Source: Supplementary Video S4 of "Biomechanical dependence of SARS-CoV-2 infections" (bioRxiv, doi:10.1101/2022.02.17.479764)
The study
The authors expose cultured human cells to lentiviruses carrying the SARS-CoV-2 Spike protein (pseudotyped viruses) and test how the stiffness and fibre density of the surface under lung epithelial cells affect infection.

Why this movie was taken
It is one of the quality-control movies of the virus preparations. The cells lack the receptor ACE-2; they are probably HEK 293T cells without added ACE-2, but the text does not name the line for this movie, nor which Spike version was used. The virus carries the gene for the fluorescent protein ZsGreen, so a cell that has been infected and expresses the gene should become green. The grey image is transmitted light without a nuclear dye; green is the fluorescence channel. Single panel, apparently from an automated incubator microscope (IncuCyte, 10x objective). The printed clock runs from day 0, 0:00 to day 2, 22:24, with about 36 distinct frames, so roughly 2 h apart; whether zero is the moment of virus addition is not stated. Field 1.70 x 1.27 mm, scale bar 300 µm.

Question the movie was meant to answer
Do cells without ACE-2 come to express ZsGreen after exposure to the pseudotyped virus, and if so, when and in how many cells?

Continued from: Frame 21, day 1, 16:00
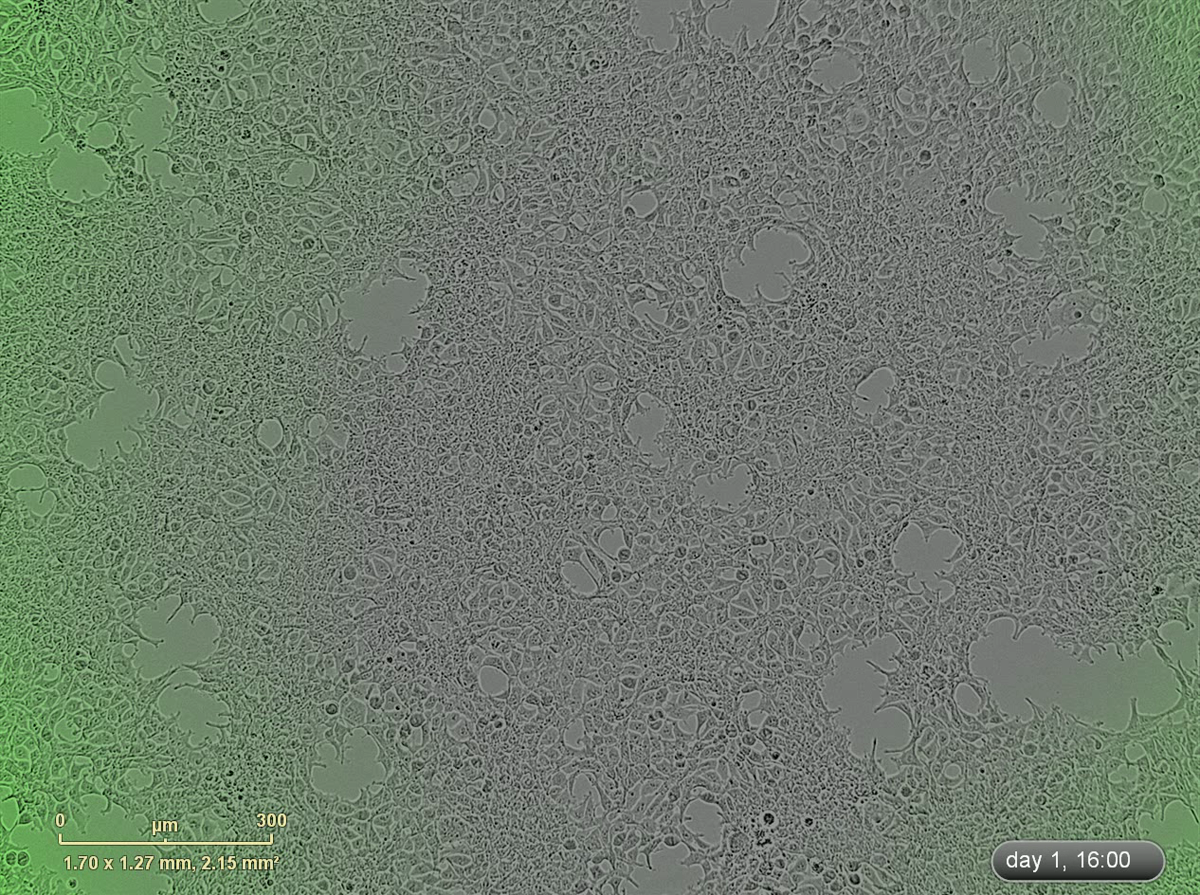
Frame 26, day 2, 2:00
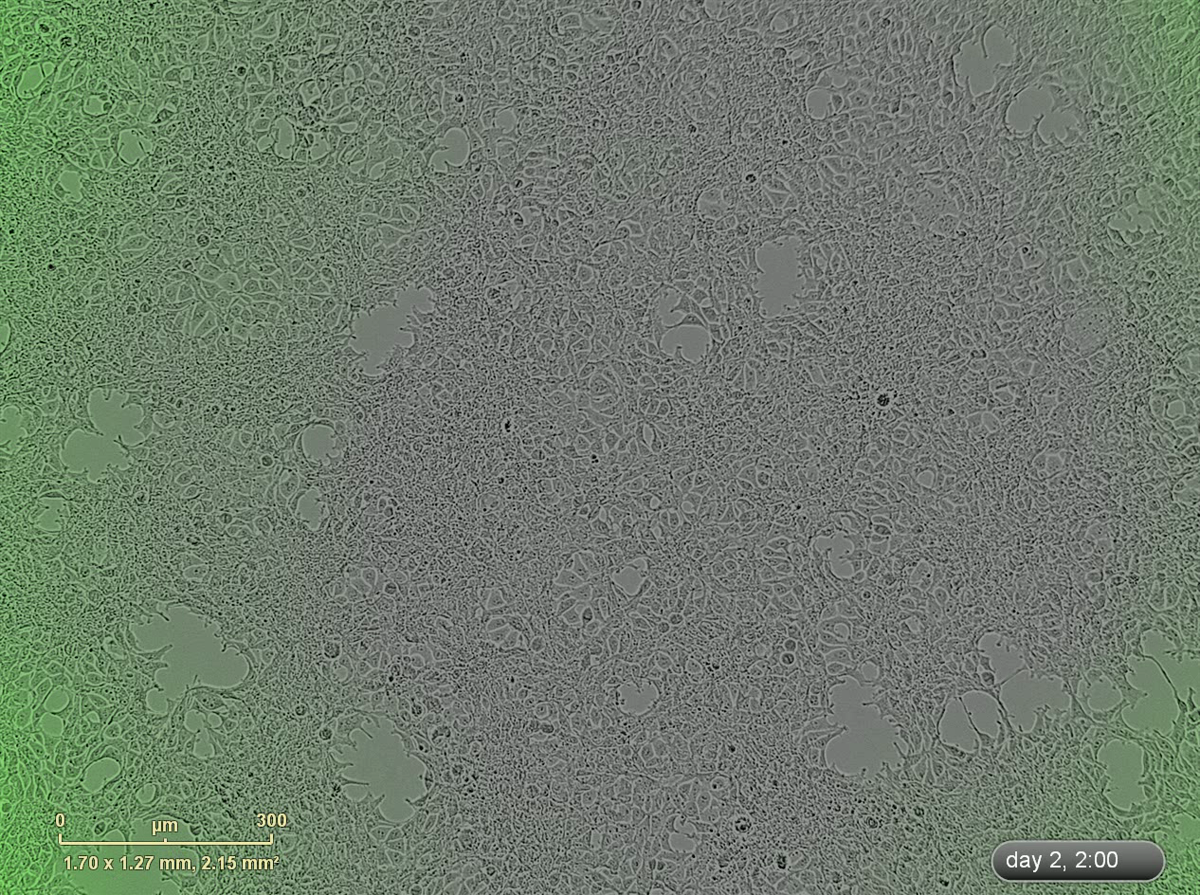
The cells have almost completed the sheet, but they still move and pull within it. Those around the central gap and several upper-left gaps close most of the bare ground, the upper left largely between 42 and 46 h. In the left-central sheet, a pair of small openings is clear at 42 h and sealed by 48 h, so neighboring cells readily repair brief breaks. The elongated gap narrows at its waist as opposing edges approach, and in the lower-right bay, advancing cells and thin bridges subdivide the remaining space.

Other gaps resist: a round opening below the left-central gap widens and persists, and a lower-left gap enlarges, probably because tension in the surrounding cells outweighs crawling. A dark granular body appears where the small opening right of center has closed, probably a dying cell or debris.

No cell stands out with ZsGreen. At 50 h, even the slowest companion culture of the study has dozens of bright cells or clusters, so blocked entry is further favored here, though inactive virus in this well remains possible.

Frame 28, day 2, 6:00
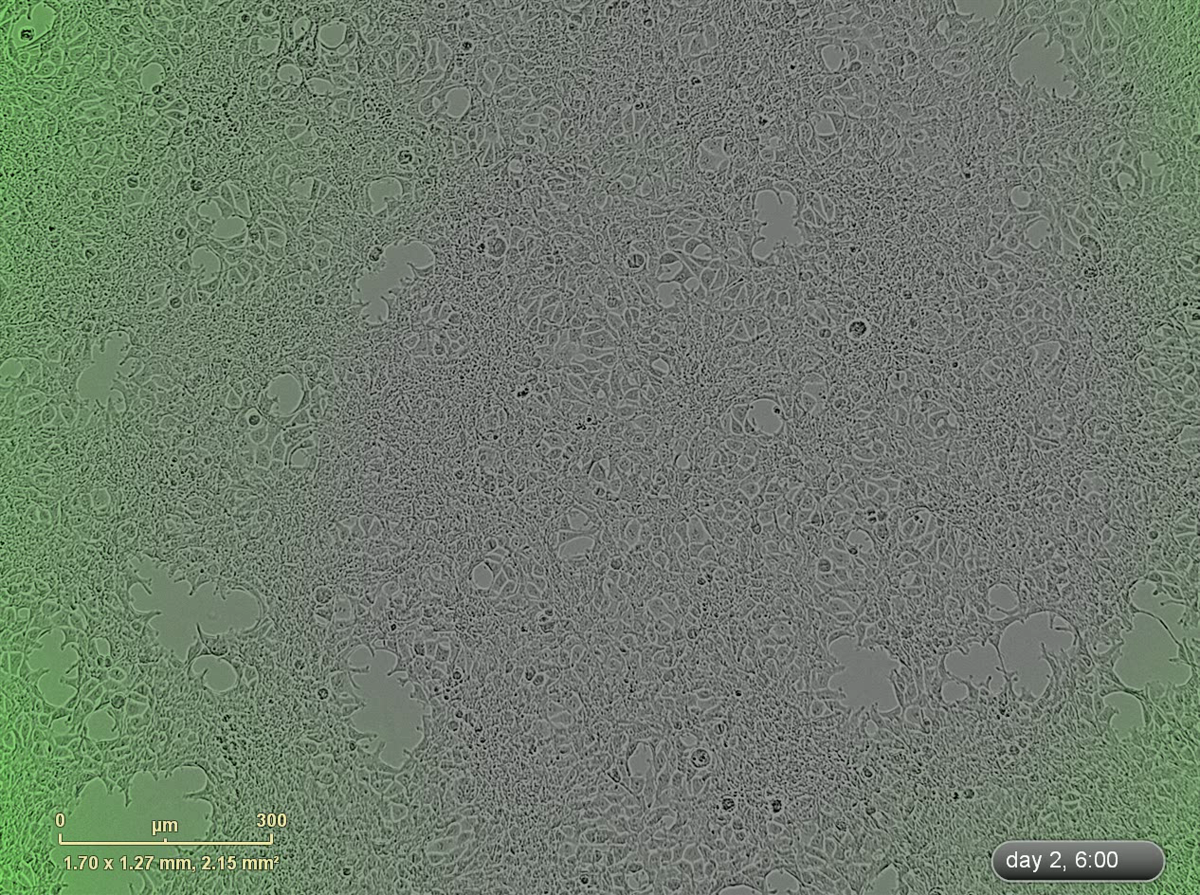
The cells are still filling the last bare ground, but the nearly complete sheet keeps opening where it is thinnest. Spread cells have occupied almost all of a small gap near the center, and the two-lobed gap near the left margin shrinks to about half its area, its lobes now merged into one irregular opening roughly 60 by 90 µm. Just right of the filled central gap, a larger opening rounds out at 52 h, then narrows with spiky edges by 54 h, so closure is not steady.

Near the lower-left gap, the thin cells separating two small openings give way by 52 h, leaving one larger hole. Beside it, stretched cells reorganize into a compact rim around a rounded opening, probably under actomyosin tension. A new round opening appears right of center within the last 2 h, where broad, thinly spread cells lay before. One dark round cell stays unspread and drifts slightly relative to its neighbors, suggesting loose attachment and probably death.

No cell stands out with ZsGreen at 54 h, which extends the negative result.

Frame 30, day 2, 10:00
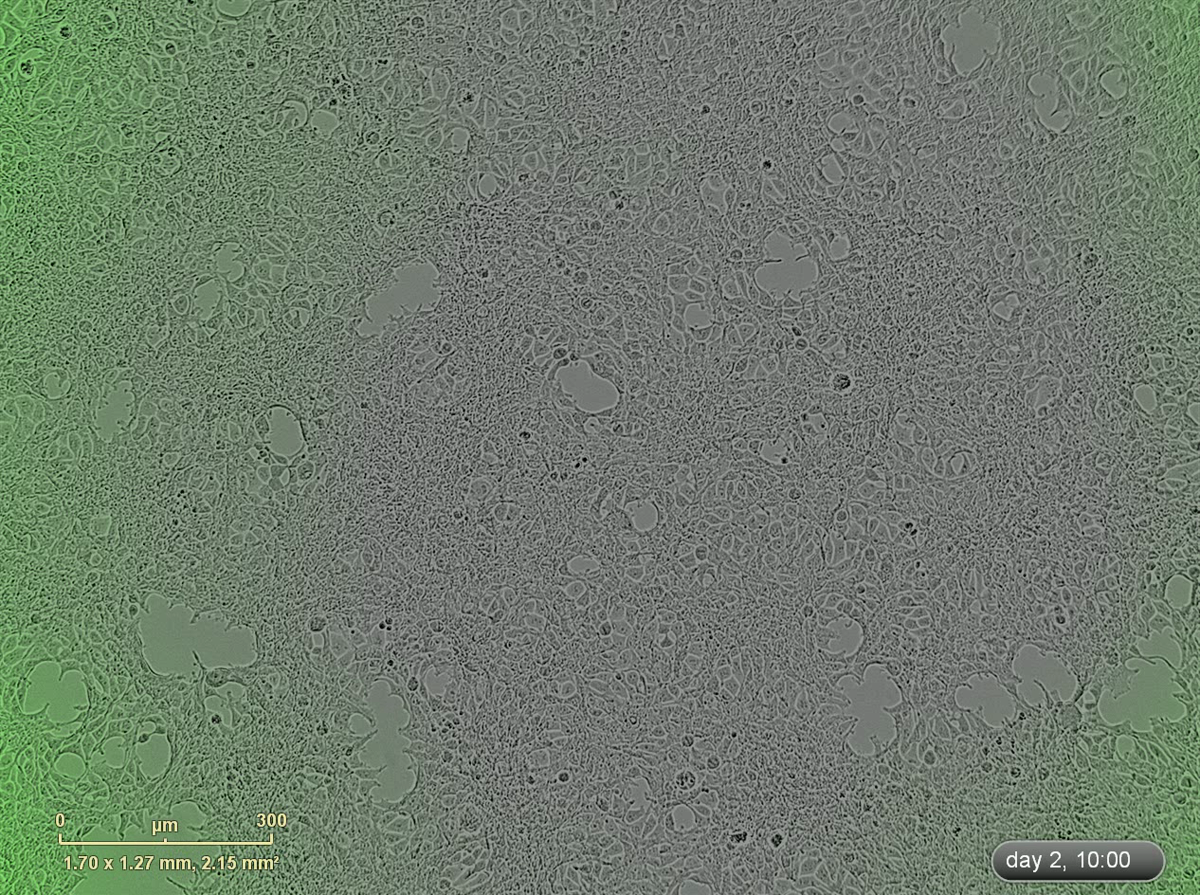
The cells have become a nearly complete but tense sheet, in which openings form and heal within hours. The round opening that had just appeared right of center, with a small dark body at its rim, narrows slowly and is still open at 58 h, while one broad flat cell nearly fills the small round opening beside the lower-left gap at 56 h. Meanwhile the cells near the center open a new hole by 56 h and widen it by 58 h to roughly 80 µm. It forms in a patch of unusually broad, thinly spread cells, probably the weakest part of the sheet. Rounded cells sit at its rim, so rounding for division or death may have released contacts that neighboring actomyosin tension then pulled open. In the left-central sheet, the elongated gap rounds out at 56 h, then narrows with a spikier edge, so pulling and crawling seem to alternate there.

At 56 h a pair of round cells with dark central bars in the left-hand sheet suggests that division continues despite crowding. The dark round cell right of center again drifts relative to its neighbors, strengthening the case for loose attachment.

No cell stands out with ZsGreen at 58 h, in keeping with blocked entry.

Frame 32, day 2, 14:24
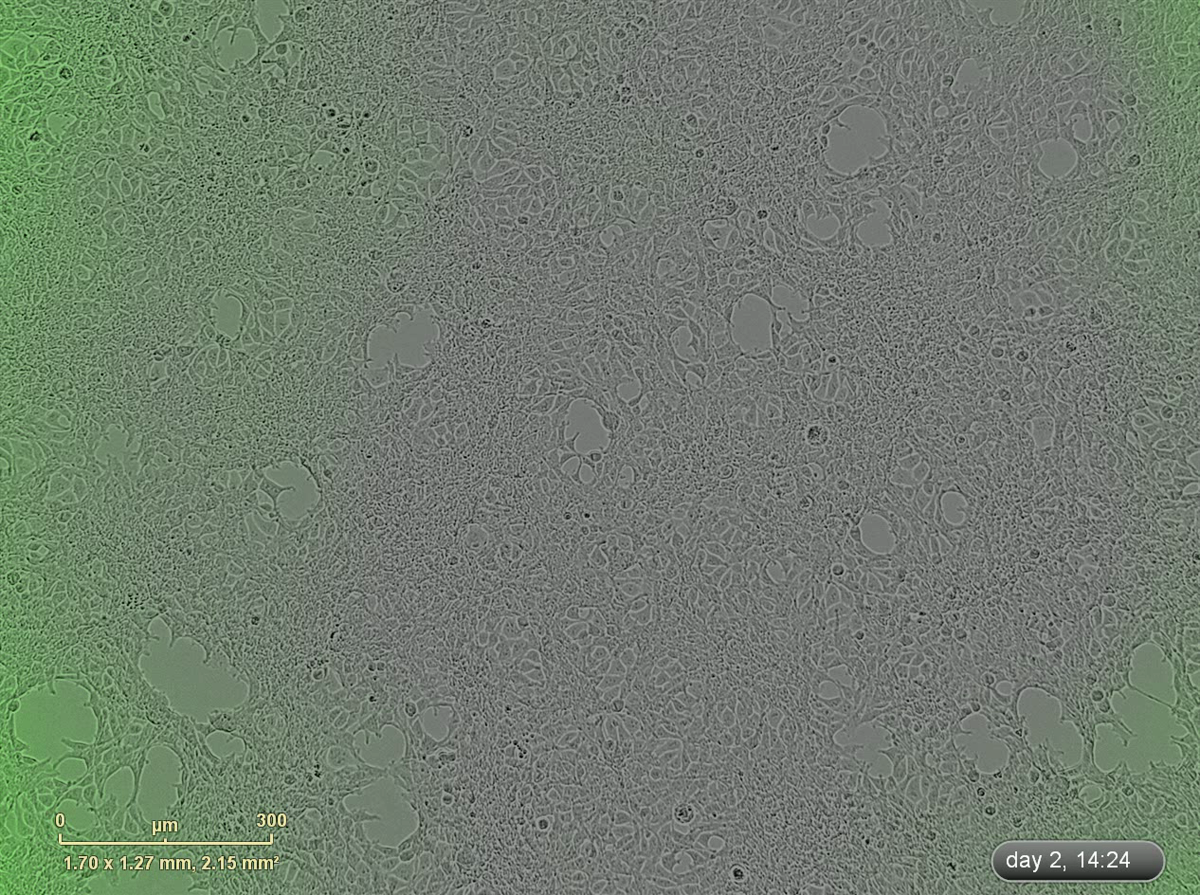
The cells now form a sheet that behaves like a tense fabric, healing in some places while it tears in others. Allowing for another shift of the view, they narrow the central hole after it peaks at 60 h, and nearly fill the gap at the lower right of center. Just right of the central hole, an oval opening roughly 60 by 80 µm is clear at 60 h and filled by spread cells at 62 h, so a break that large can heal in little over 2 h. The long lower gap pinches at its waist at 60 h and is split in two by a bridge of cells at 62 h.

Against this, cells in the upper right open a hole by 60 h and widen it to roughly 90 µm, and another rounds out right of center in the last interval. The gap near the lower-left margin widens and becomes smoother, as actomyosin tension along its rim would produce. Beside the gap left of center, a spread cell extends into bare ground, so crawling still supports repair. Crowding may strengthen contractility, but cells peeling off the substrate could also open holes.

No cell stands out with ZsGreen at 62 h, so the negative result and its caveats stand.

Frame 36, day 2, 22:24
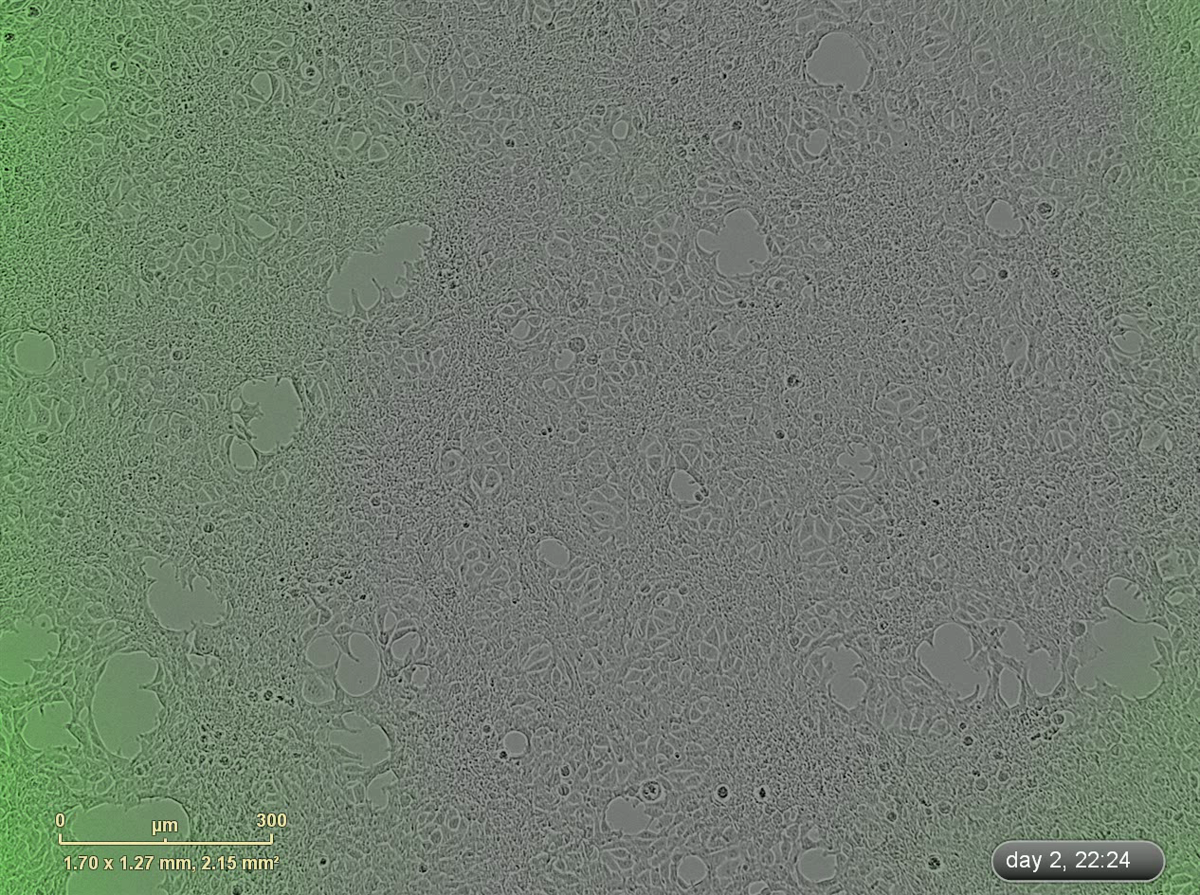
The cells end in a nearly complete sheet where opening and healing are roughly balanced, with bare ground staying near 2%. Allowing for the shifted view, they reduce the central hole to a small remnant, and the paired openings right of center mostly fill. The large lower-left gap loses its right lobe by about 68 h. Nearby, a slender opening is lost while its neighbor widens to about 100 by 150 µm at 70 h, probably because tension strips away or compacts the thin cells bordering it. The round opening below the elongated left-central gap doubles in area to about 80 by 100 µm, the elongated gap itself also enlarges, and new rounded openings appear right of center by 64 h and below center by 68 h. Dark granular clusters remain local, so some cells are probably dying without widespread toxicity.

No cell stands out with ZsGreen by 70 h. In this field, the cells show no detectable transduction, as expected if missing ACE-2 blocks entry. Companion cultures of the study express ZsGreen brightly on the same printed clock, so the signal could have been seen, although the marginal background could hide dim cells. Inactive virus is excluded only if those cultures received the same preparation, which is not stated.

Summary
Spike-carrying lentivirus normally enters by binding ACE-2, followed by protease activation of Spike and membrane fusion; reverse transcription, integration and ZsGreen expression then follow. ZsGreen therefore reports the completed chain, and cells lacking ACE-2 should stop it at entry. In other work, Spike-pseudotyped ZsGreen lentivirus infected 293T cells carrying ACE-2 but not the parental 293T cells (PMC7291041).

The cells stayed largely healthy and built a sheet. At 0 h they formed scattered islands with about 53% of the ground bare. By 10 h islands were merging (40% bare), by 20-24 h they made a connected network (23-16%), by 40 h they were near confluence (3%), and from 50 h about 2% stayed bare. Crawling and adhesion probably closed the gaps, while rising coverage implies proliferation; round cells with dark central bars, resembling metaphase plates, support division around 26 h and again at 56 h. Cells also pulled contacts apart from about 22 h, and from 50 to 70 h openings formed and healed in the crowded sheet, probably as actomyosin tension competed with spreading. Dark granular bodies suggest a few deaths. No cell stood out with ZsGreen.

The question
No cell detectably came to express ZsGreen, so there is no onset time to report and the visible count is zero in this field, at every time point from 0 to 70 h. The marginal signal covers cells and bare ground alike and did not move with the cells when the view shifted, as expected of background. The same search finds ZsGreen cells in three companion movies of the study with the same printed clock: two show their first by about 4 to 8 h and hundreds of bright cells or clusters by 24 h, and the third shows its first around 12 h and about 50 by 70 h. So the reporter can be seen under this imaging, and late onset is an unlikely explanation if the schedules match. The movie answers the descriptive question clearly for bright expression; dim cells could be hidden, especially at the margins. It fits blocked entry without proving it: inactive or too little virus in this well could look the same, because a shared preparation and dose are not stated. A matched ACE-2-expressing culture from the same batch would settle this.

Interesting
First, the nearly complete sheet keeps opening smooth, rounded holes, several of them where unusually broad, thinly spread cells had been; one lower-left opening reached about 100 by 150 µm at 70 h. A companion culture full of ZsGreen cells shows similar late holes while another closes completely, so the holes do not seem to require or exclude transduction. Tension may exceed weak attachment to the substrate or between cells. I am confident of the openings, moderately of the cause. Myosin inhibition, a more adhesive coating and imaging every few minutes would test it, with uninfected cells as control.

Second, a few unusually large cells are present, some already at 0 h. One broad, flat cell, about 75 µm across, has a single large nucleus-like body, which fits polyploidy better than a many-nucleus fusion product; early presence also makes Spike-driven fusion less likely if virus was added near zero. Confidence is low without nuclei. DNA and membrane labels, with a Spike-free control, would separate these.

Third, probable mitoses at 56 h suggest division continues despite crowding, implying weak contact inhibition. Confidence is moderate. EdU labelling and nuclear counts against local density would test it.

